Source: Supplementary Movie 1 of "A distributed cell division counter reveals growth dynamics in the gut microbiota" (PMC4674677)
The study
The authors engineer Escherichia coli to make, on arabinose induction, a self-assembling protein fused to a red fluorescent protein (mRFP1), which forms fluorescent particles inside cells. The inducer is then removed to stop further production. They test whether the particles can be used to estimate how many generations a population has grown, in culture and in the mouse gut.

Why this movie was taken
It is part of the performance tests of the method, following labelled cells directly as they grow into a microcolony under an agarose pad (M9 medium with glucose and casamino acids). Greyscale is phase/brightfield; red is the RFP channel, overlaid. Single panel, widefield time-lapse, 100x objective. One frame every 5 min, 62 frames (about 305 min if none were dropped). Field of view 37.38 µm per side (about 0.06 µm per pixel); no printed clock or scale bar. The exact strain and particle protein are not stated for this movie (probably the lab strain DP10).

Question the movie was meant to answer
What happens to the red fluorescent signal, in number, brightness and location, as the cells grow and divide?

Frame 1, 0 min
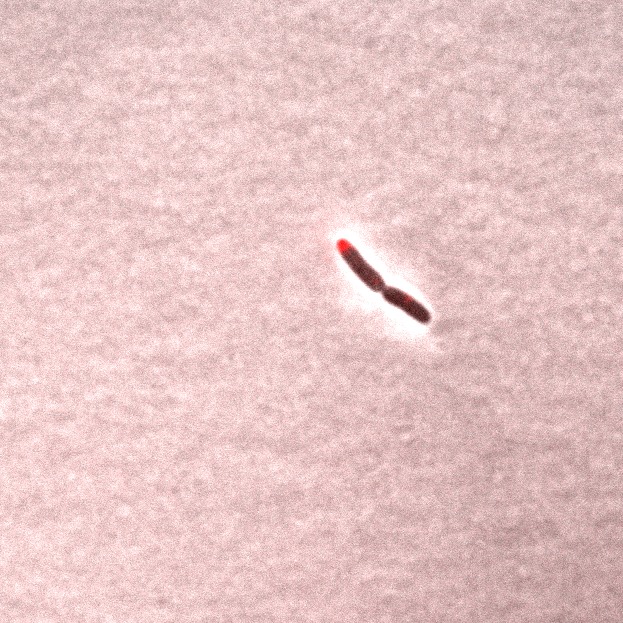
An E. coli cell is finishing division, or has just finished: two rods, each about 3.5 to 4 µm long, are joined end to end at a deep constriction, where the FtsZ-guided septum builds the two new poles. The outer ends are therefore the older poles. Phase contrast cannot show whether the cytoplasms are already sealed from each other.

In this strain, arabinose drove synthesis of a self-assembling protein fused to mRFP1, which clusters into particles. With the inducer gone, growing cells should make little new fusion protein and have only the existing stock to pass on. If particles neither split nor degrade, each goes to one daughter or the other, so the fraction of cells carrying one falls by about half per generation. The movie tests that assumption in single lineages.

At the start the stock is already unequally shared. One cell carries a compact, bright mRFP1 particle filling its old pole; its sister has only a faint mid-cell spot, and a similar weak spot lies near the septum in the first cell. These could be small assemblies or leftover fusion protein. Large protein aggregates in E. coli are typically excluded from the nucleoid and settle at poles, which probably explains the bright particle's position.

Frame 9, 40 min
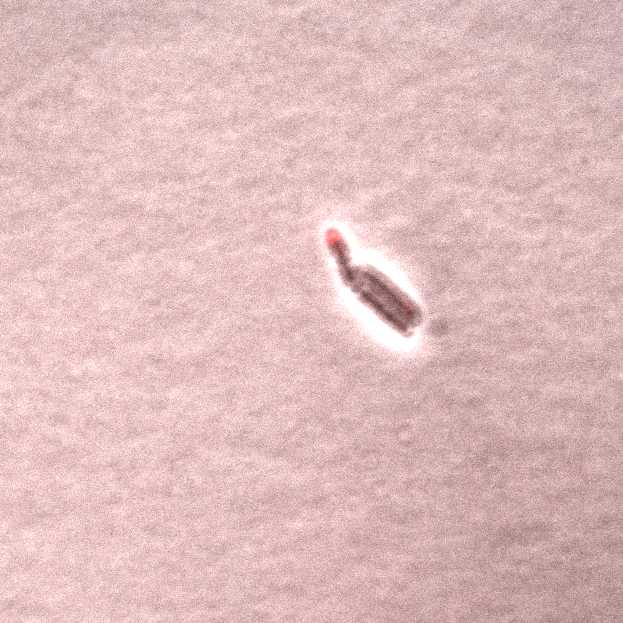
The cells are growing and dividing, but the large particle is being passed on whole. The particle-bearing cell constricts near its middle at about 20 min and looks divided by 25 min. The bright mRFP1 particle stays at its old pole, so one daughter inherits it and the other receives no comparable signal. This is the all-or-none inheritance the counter needs. Its slightly weaker, broader appearance could be focus drift or bleaching, so it is not evidence of particle loss.

Elongation first buckled the original junction (by 15 min), because cells pushing end to end under the pad have little free room. The inner poles then slipped past each other, and the particle-free daughter now lies alongside the original sister. That sister has lengthened from about 3.5 to 5 µm without a clear septum, so I count at least three cells, one with an obvious particle.

The faint spots fade as the cells defocus, but they are real signal: at 35 min there is one in the particle-free daughter and one at or beside the original sister, and the latter is seen again at 40 min. They sit at different places along the cells than at 0 min, as small, freely diffusing assemblies would. In *E. coli*, aggregates are known to diffuse passively, more slowly as they grow, and to be hindered by the nucleoid (PMC3636022). So the number of labelled cells here depends on how weak a particle is counted.

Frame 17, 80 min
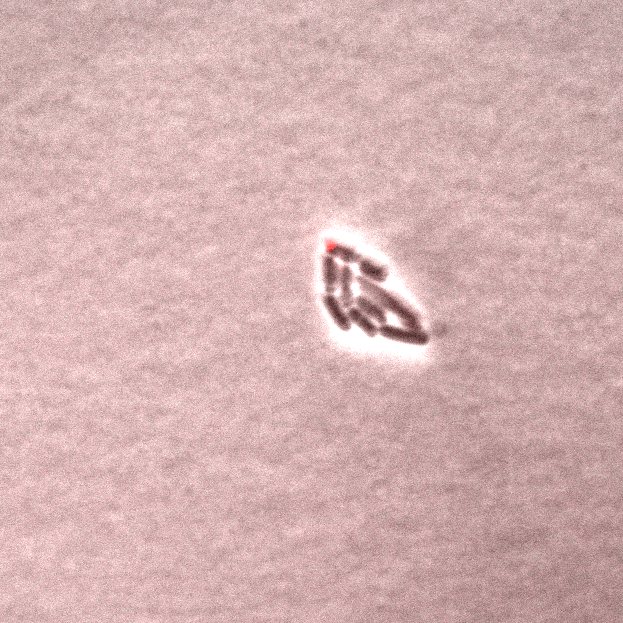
The microcolony has grown to about nine cells, yet the large mRFP1 particle still marks only one. Its carrier constricts again by 45 min and the daughters are separate by 55 min; by 80 min that carrier has divided once more. Three divisions in about 80 min give this lineage a cycle of roughly 25 to 30 min. Each time the intact particle goes to one daughter, so growth reduces the labelled fraction while the particle itself is not visibly split. It probably remains at the old pole, although the cells' folding between 45 and 55 min leaves that uncertain.

All the divisions fall on one side of the family. The first carrier now has about eight descendants, as three divisions in 80 min would give. The original sister is still a single rod, close to 5 µm long and no longer lengthening, so growth and division have both stalled there for an unknown reason. Newborn cells slide alongside one another, probably because end-to-end growth buckles under confinement and adhesion.

Two weak mRFP1 foci recur from 45 to 60 min, one near the outer end of the original sister and one near the inner end of the particle-free daughter from the 25 min division. They are probably small assemblies, each in its own lineage. Both are close to the detection limit by 65 min and not clear at 80 min.

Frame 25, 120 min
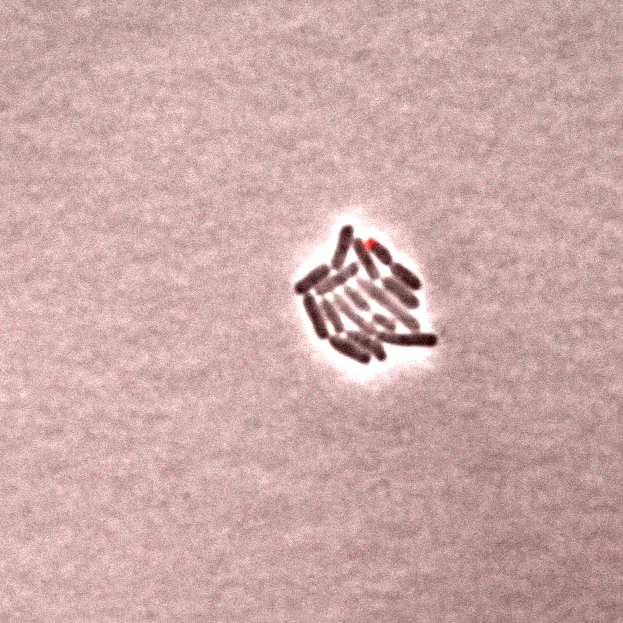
The single bright mRFP1 particle has passed intact through a fourth division while the colony has nearly doubled, to roughly 16 or 17 cells. Its carrier lengthens from 95 to 105 min, divides by about 115 min, and leaves the particle in one daughter at the end away from the new septum. That end is the old pole, which makes polar retention more secure than I allowed at 80 min. No second bright particle appears, as expected if synthesis has stopped and the assembly does not split. It sharpens again with the cells after 85 min, so the earlier dimming was probably focus.

Counted from two cells, the colony has made only about three doublings, roughly 40 min each. That average hides a split: the original sister is still one undivided rod of about 4.7 µm, while the first carrier's descendants have doubled about every 30 min. The carrier's sister from the 80 min division lengthens to about 2.7 µm and shows no clear septum, so the particle imposes no obvious growth cost here, though this is one lineage. Daughters keep buckling and sliding alongside each other, rounding the colony.

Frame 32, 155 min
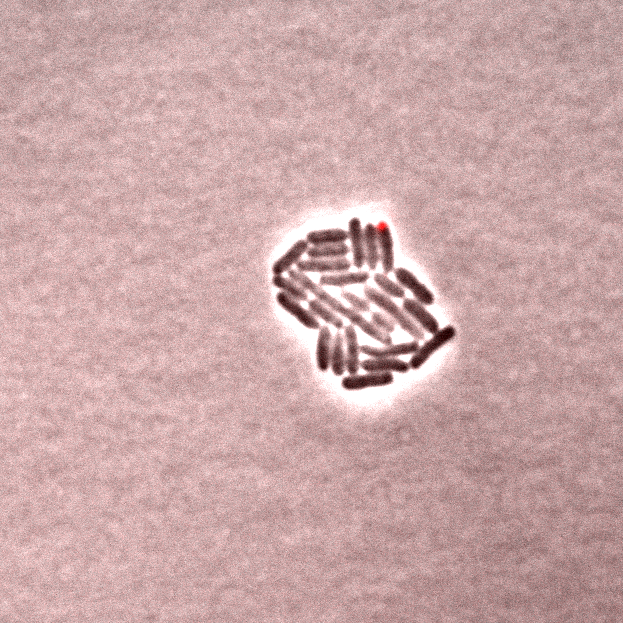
The particle's carrier grows without dividing while the colony around it goes through a burst of divisions. Cells mostly lengthen until 130 min, many split by 140 min, and most then lengthen again, leaving roughly 26 to 28 cells. This loose synchrony probably reflects their recent shared ancestry. The carrier, newborn at about 115 min, extends from about 2 to nearly 3 µm with no clear septum, and the mRFP1 particle stays compact at its old pole.

The labelled fraction therefore falls to about one in 27 through divisions in the other lineages. The counter reads the average growth of the population and does not depend on each carrier dividing in step. At 40 min since its last division, the carrier no longer keeps the 25 to 30 min cycle I estimated at 80 min.

Not every cell joins the burst. The original sister (about 4.7 µm), the carrier's sister from the 80 min division (about 2.7 µm) and two short rods farther inside neither lengthen nor divide, so a group of cells near the carrier is already stalled.

Mechanical folding continues: a long cell at the colony edge divides, and its daughters then hinge at their shared new poles. Elsewhere daughters swing into side-by-side stacks, and the carrier itself has rotated so that its particle-bearing pole faces outward.

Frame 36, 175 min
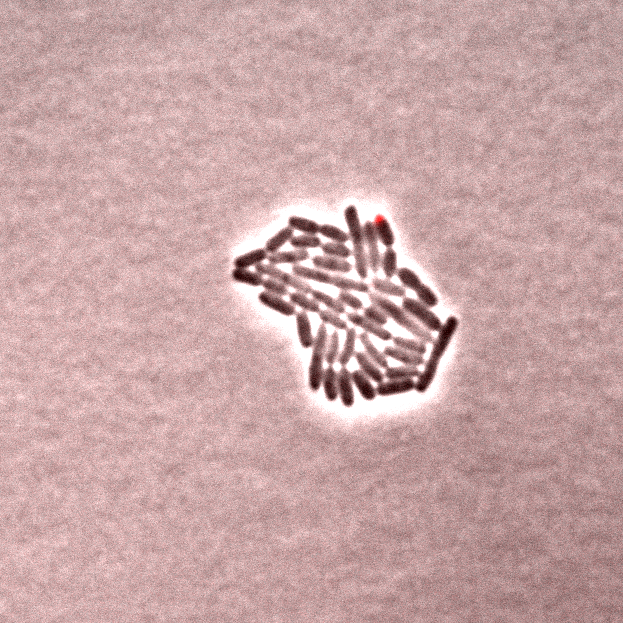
The particle's carrier has now divided, and again the mRFP1 assembly went whole to one daughter. A constriction is visible by 165 min and the daughters look separate by 170 min. The particle stays at the outer old pole and its sister shows no comparable signal. The carrier's cycle therefore lasted about 50 to 55 min, a delay rather than an arrest.

Many neighbours divide in the same burst, bringing the colony to roughly 45 cells, although a few, including a long edge cell, remain undivided. From two cells this is about 4.5 doublings, or 39 min each on average, while the obvious particle count stays at one.

Many newborns are now only about 1.5 to 2 µm long, against 3.5 to 4 µm at the start, so division has outpaced elongation. Such reductive division is known in *E. coli* when growth slows; here nutrient adjustment or depletion is possible but untested. One daughter at the colony edge also swings outward between 165 and 175 min, probably as growing neighbours push it.

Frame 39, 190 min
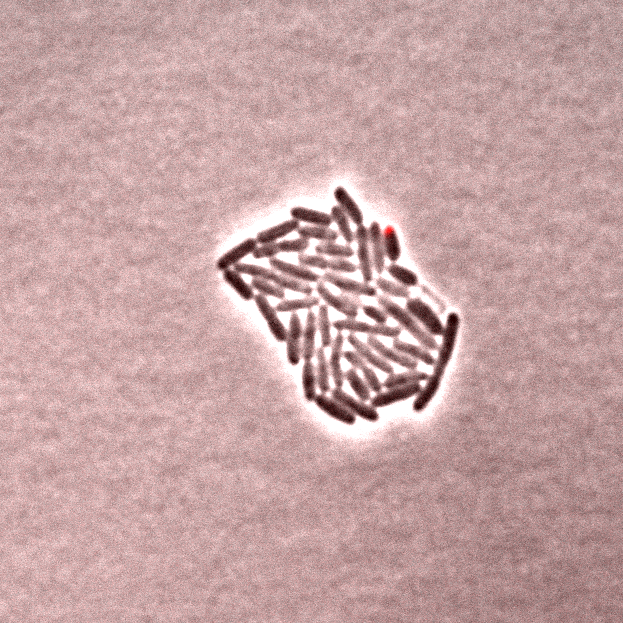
The colony has moved back from its division burst into elongation: most newborns lengthen and few divide. One clear division splits the long outward-pointing rod near the carrier by about 185 min, and its daughters then hinge. The long edge cell grows from about 4.4 to 5.7 µm without a visible septum, so its division is delayed but its growth is not. This regrowth weakens my suggestion of nutrient depletion at 175 min.

Between 185 and 190 min, a constricted cell or newly divided pair near the carrier seems to be lost from the edge, leaving a pale outline. Sudden loss of phase density suggests lysis, in which the envelope fails and cytoplasm escapes. Sliding over the inner neighbour, which now looks thicker, is also possible. The carrier and the intact cell beside it, probably its sister, shift toward the gap, as if support had been removed.

The mRFP1 particle remains whole at its carrier's outer pole. If lysis occurred, an unlabelled death would slightly raise the labelled fraction, making the counter underestimate divisions.

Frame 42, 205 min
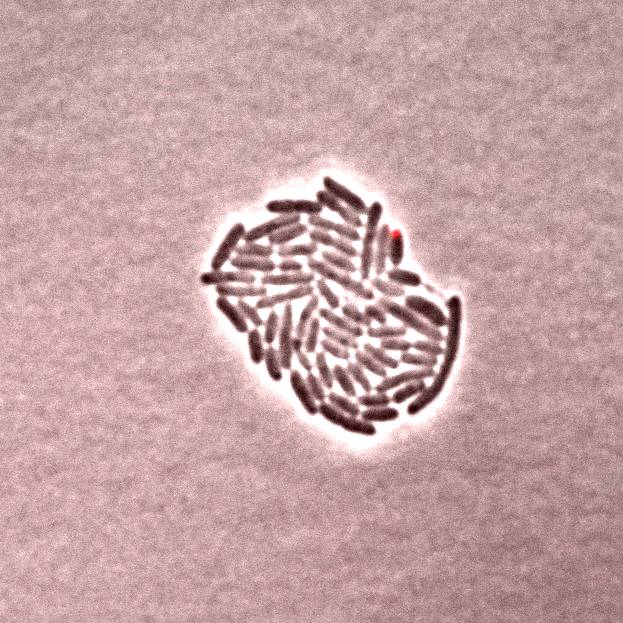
The colony enters another division wave, but the particle's carrier does not join it. Many interior rods split between 195 and 200 min, and a lower-edge cell divides by 205 min, giving roughly 60 cells: nearly five doublings from two, or about 42 min each. The single compact mRFP1 particle stays at its carrier's outer pole, so the labelled fraction falls to about one in 60.

The carrier stays near 2 µm over these 15 min, as does its probable sister, and the thick neighbour also barely elongates. The unlabelled cells' shared slowdown makes a simple particle burden less likely; local stress is a guess. By contrast, the long edge cell extends from about 6 to nearly 8 µm without a visible septum, suggesting blocked division with growth intact. It bows around the expanding colony.

The pale outline persists as shrinking fragments, which favours lysis over sliding, though overlap remains possible. At the opposite corner, an interior rod pushes out between two edge cells, relieving growth pressure.

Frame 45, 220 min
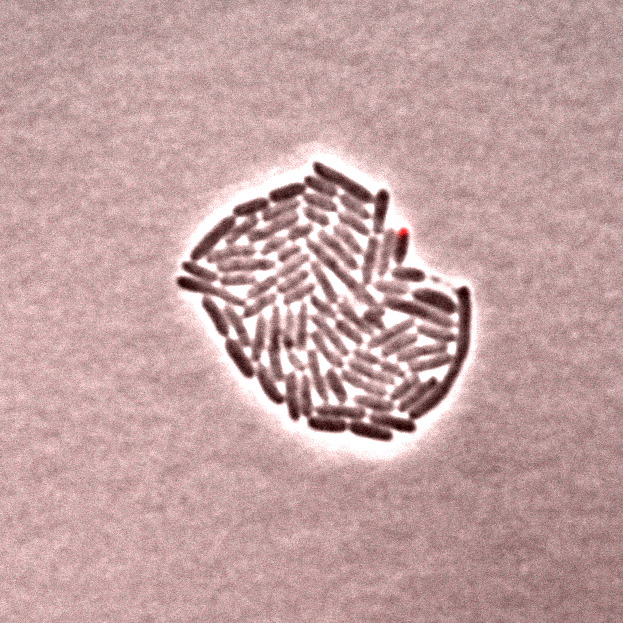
The colony is mostly elongating, with a few divisions, while the particle's carrier appears growth-arrested. Many rods lengthen, and the rod capping the top edge reaches nearly 4 µm. Clear divisions split an upper-edge cell by 210 min, then the upright cell near the carrier and a lower-edge cell by 215 min. That gives roughly 70 to 80 cells, with still one compact mRFP1 particle at its old pole.

The carrier remains near 2 µm about 50 min after its birth, so this delay is deeper than its last one, when it had elongated before dividing. Its probable sister and the thick neighbour also barely change, and the surrounding colony grows past them, deepening the notch. The thick neighbour is the carrier's sister from the 80 min division, and it has not lengthened since about 115 min. Arrest in this corner therefore began well before the suspected lysis at 190 min, so the lysis cannot explain all of it. A stress shared by these related, adjacent cells is plausible, but its cause is unknown.

The long edge cell reaches almost 9 µm without a visible septum, consistent with continued filamentation, and its lower end now presses against neighbouring rods. At the opposite corner, a second elongating rod pushes out beside the first, relieving interior pressure.

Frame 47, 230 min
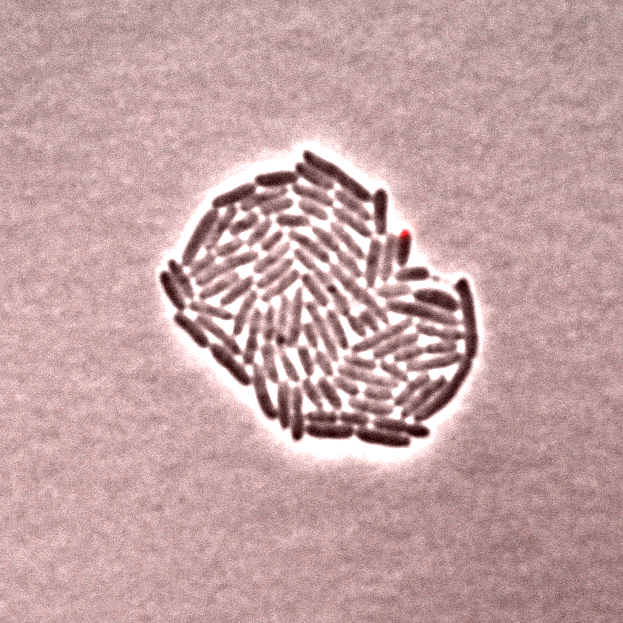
Another division wave runs through the colony, mainly in the interior, while the particle's carrier remains stalled. Several interior rods split, and by 230 min a long rod in the lower inner row becomes two end-to-end daughters. I estimate about 90 cells, or 5.5 doublings from two (about 42 min each). The compact mRFP1 particle still marks one cell, at its old pole.

The carrier stays near 2 µm about 60 min after birth, already longer than its previous whole cycle. Its probable sister and the thick neighbour do not visibly lengthen either. Because those relatives stall without the particle, particle burden alone is unlikely; a stress shared through position or recent ancestry fits better but is not shown.

At the opposite corner, the longer outward-pointing rod divides by 225 min. Its outer daughter and the adjacent rod swing flat against the colony edge, probably pushed by growth behind them.

The filament reaches about 9.5 µm and shows a slight narrowing near mid-length, perhaps a late constriction or just a bend. Dark spots between interior rods may be overlapping poles under crowding.

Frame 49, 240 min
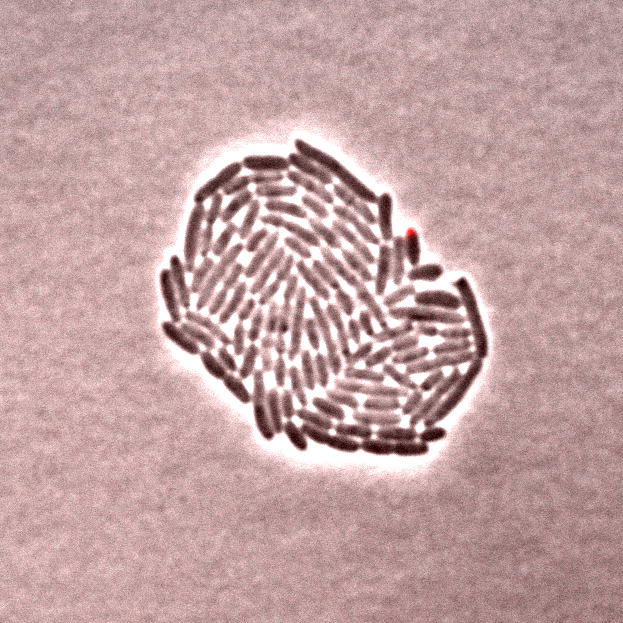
The long edge filament has finally divided: it kinks at the mid-length narrowing by 235 min and is two rods of about 4.5 to 5 µm hinged at their new poles by 240 min. Septation there was delayed, not blocked as I suggested at 205 min, and the site was near the middle, consistent with working division-site placement. On the opposite edge, a rod capping the top reaches nearly 6 µm without a clear septum.

Divisions continue elsewhere, including a lower-edge rod whose outer daughter is pushed outward, giving roughly 105 to 110 cells. The single mRFP1 particle therefore marks under 1% of them. Its carrier tilts as neighbours press but stays near 2 µm, about 70 min after birth; its probable sister is equally static.

Inside the colony, one dark spot persists beside unusually pale rods. Crowding may be tipping cells out of the monolayer, as known in other confined microcolonies, though focus could contribute.

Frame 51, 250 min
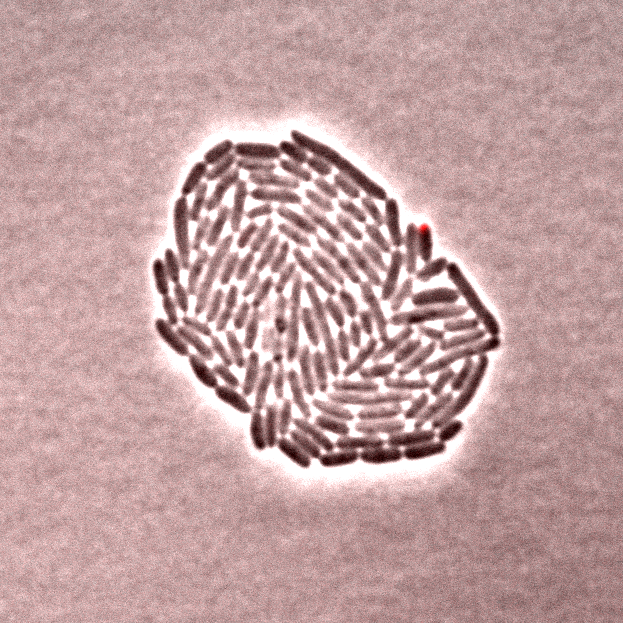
The colony keeps growing and dividing, and its mechanics are reshaping the stalled corner. A rod capping the upper edge and another on the opposite side from the carrier both split by 250 min. I estimate 120 to 130 cells, about six doublings at roughly 42 min each. The single compact mRFP1 particle keeps its old pole, so it marks just under 1% of cells.

The filament's upper daughter lengthens only slightly but pivots toward the carrier's probable sister, narrowing the notch. Its hinge with the lower daughter opens as an interior rod pushes its pole between them. The carrier (about 80 min after birth), its probable sister and the thick neighbour shift or rotate without clearly lengthening, so their movement is passive. The long top rod grows to about 6.5 µm with no clear septum.

Inside, the pale patch widens around the persistent dark spot, and a second spot appears. Rods tipping upright, seen end-on, would explain this, but pale, lysing cells are not excluded.

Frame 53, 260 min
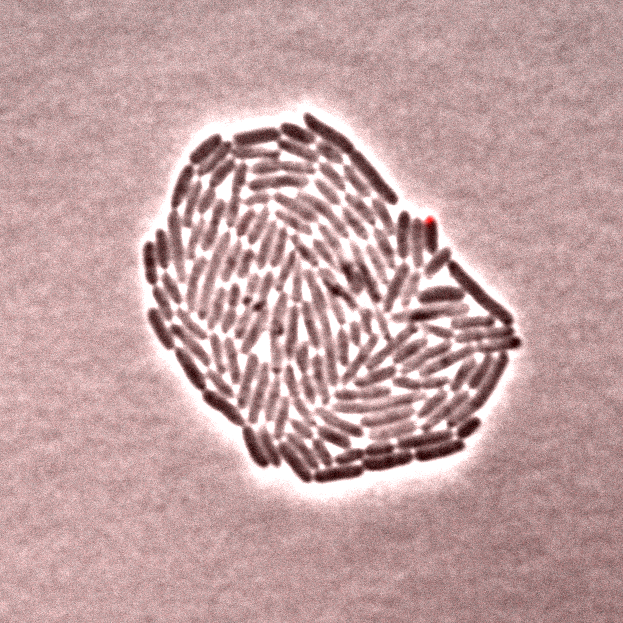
The crowded interior is probably starting to build a second layer. New dark patches appear among its rods by 255 min, and the group nearer the carrier broadens and darkens by 260 min. Overlapping or tilting cells would add optical path and look denser in phase contrast, whereas lysis would make them paler. The pale rods at 250 min have meanwhile given way to a bright gap beside normal-looking rods; tilting, sliding or loss remains possible there.

Edge cells keep growing: a lower-edge rod extends from about 2.1 to 2.8 µm, and a rod in the row above it divides by 260 min. The long top rod reaches about 7 µm and bends, perhaps at a forming septum. Interior rods push farther out between the filament's daughters, splaying them.

The colony holds roughly 140–150 cells, now probably an undercount. The whole mRFP1 particle marks about 0.7%. Its carrier remains near 2 µm, 90 min after birth, and an upright edge rod now lines up with it and its pale neighbour.

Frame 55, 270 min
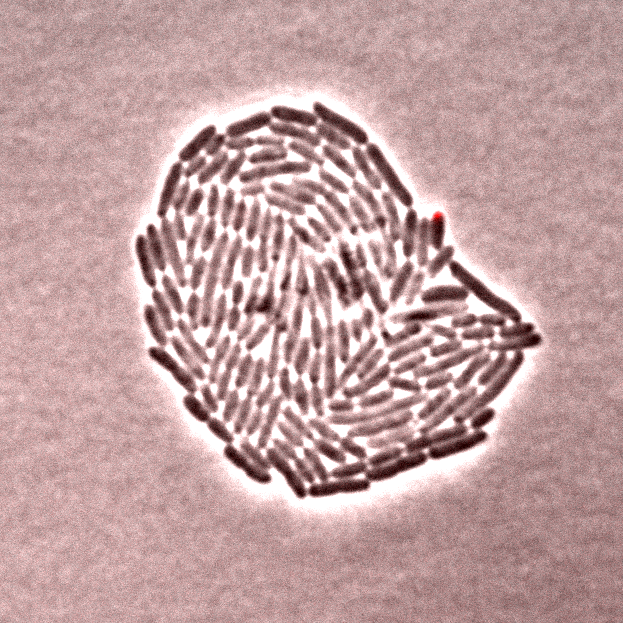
The long rod capping the colony's upper edge has completed its delayed division, showing that septation there was slow rather than blocked. It separates at the bend by 265 min, near mid-length, into daughters of about 4 µm each. A lower-edge rod also constricts by 265 min and is two short cells by 270 min.

Inside, the two dark patches spread and deepen. The one nearer the carrier now resolves into rod-shaped, overlapping bodies, which favours a second layer over lysis as their cause. Probably growth pressure there is easier to relieve vertically than by pushing the outer rows aside. At the edge, growth still moves cells outward: the rods between the filament's daughters protrude by roughly another 1 µm.

I estimate 160 to 175 cells in the colony, with overlap making counts less reliable, so the single mRFP1 particle marks about 0.6%. It stays compact at the old pole of its carrier, still near 2 µm about 100 min after birth. The carrier is displaced outward without visible growth.

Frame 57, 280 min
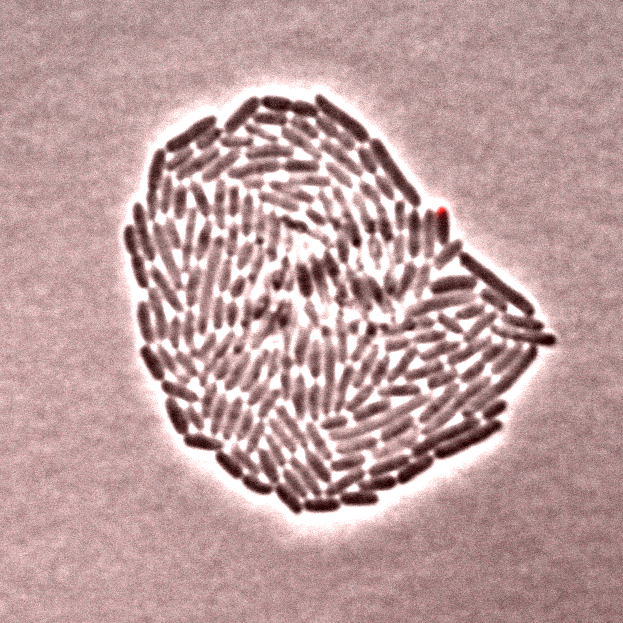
Another division wave reaches the colony's rim while the crowded interior buckles more widely. Along the lower edge, several rods constricted at 270 min are separate pairs by 275 min; one pair hinges at its new poles by 280 min as growth behind pushes outward. A cell capping the top also divides by 280 min.

The two dark patches extend into a broken central zone of overlapping short rods, small round spots (probably cells seen end-on) and bright gaps. Aligned packing is lost there, supporting a growing second layer, though I cannot exclude a few lysed cells in the gaps. The outline still advances by up to about 1 µm, so vertical escape only partly relieves the pressure.

I estimate 190 to 210 cells, about 6.6 doublings at 42 min each, so the single compact mRFP1 particle marks about 0.5%. Its carrier remains near 2 µm about 110 min after birth, and the thick neighbour is equally static. The filament's upper daughter, beside them, lengthens slightly to about 5.4 µm, so any stress is not stopping every cell in that corner.

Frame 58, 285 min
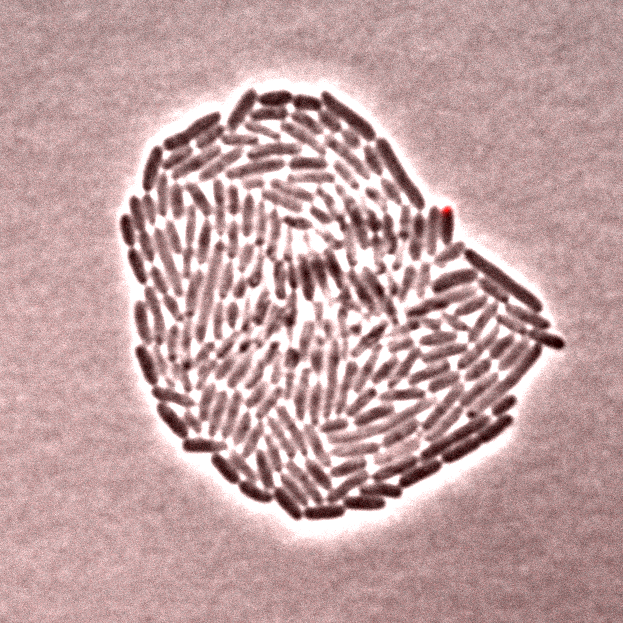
The crowded centre is probably building further into a second layer while the rim mostly elongates. Several dark stretches now cover only part of a rod, and a row of dark, side-by-side rods has become distinct in the middle. Both fit living cells crossing over or wedging above neighbours better than lysis. Darkening also spreads toward the carrier, although bright gaps remain unexplained.

Along the lower edge, recent daughters lengthen by about 0.2 to 0.4 µm. A rod of about 4.3 µm at its outer end constricts near mid-length and looks divided, and a long rod on the opposite upper edge has probably split too. The rim still advances by roughly 0.3 to 0.6 µm, so pressure is relieved both outward and upward.

With perhaps 200 to 220 cells, the single mRFP1 particle marks just under 0.5%. It stays compact at its carrier's outer old pole. The carrier, about 115 min after birth, is carried outward but remains near 2 µm.

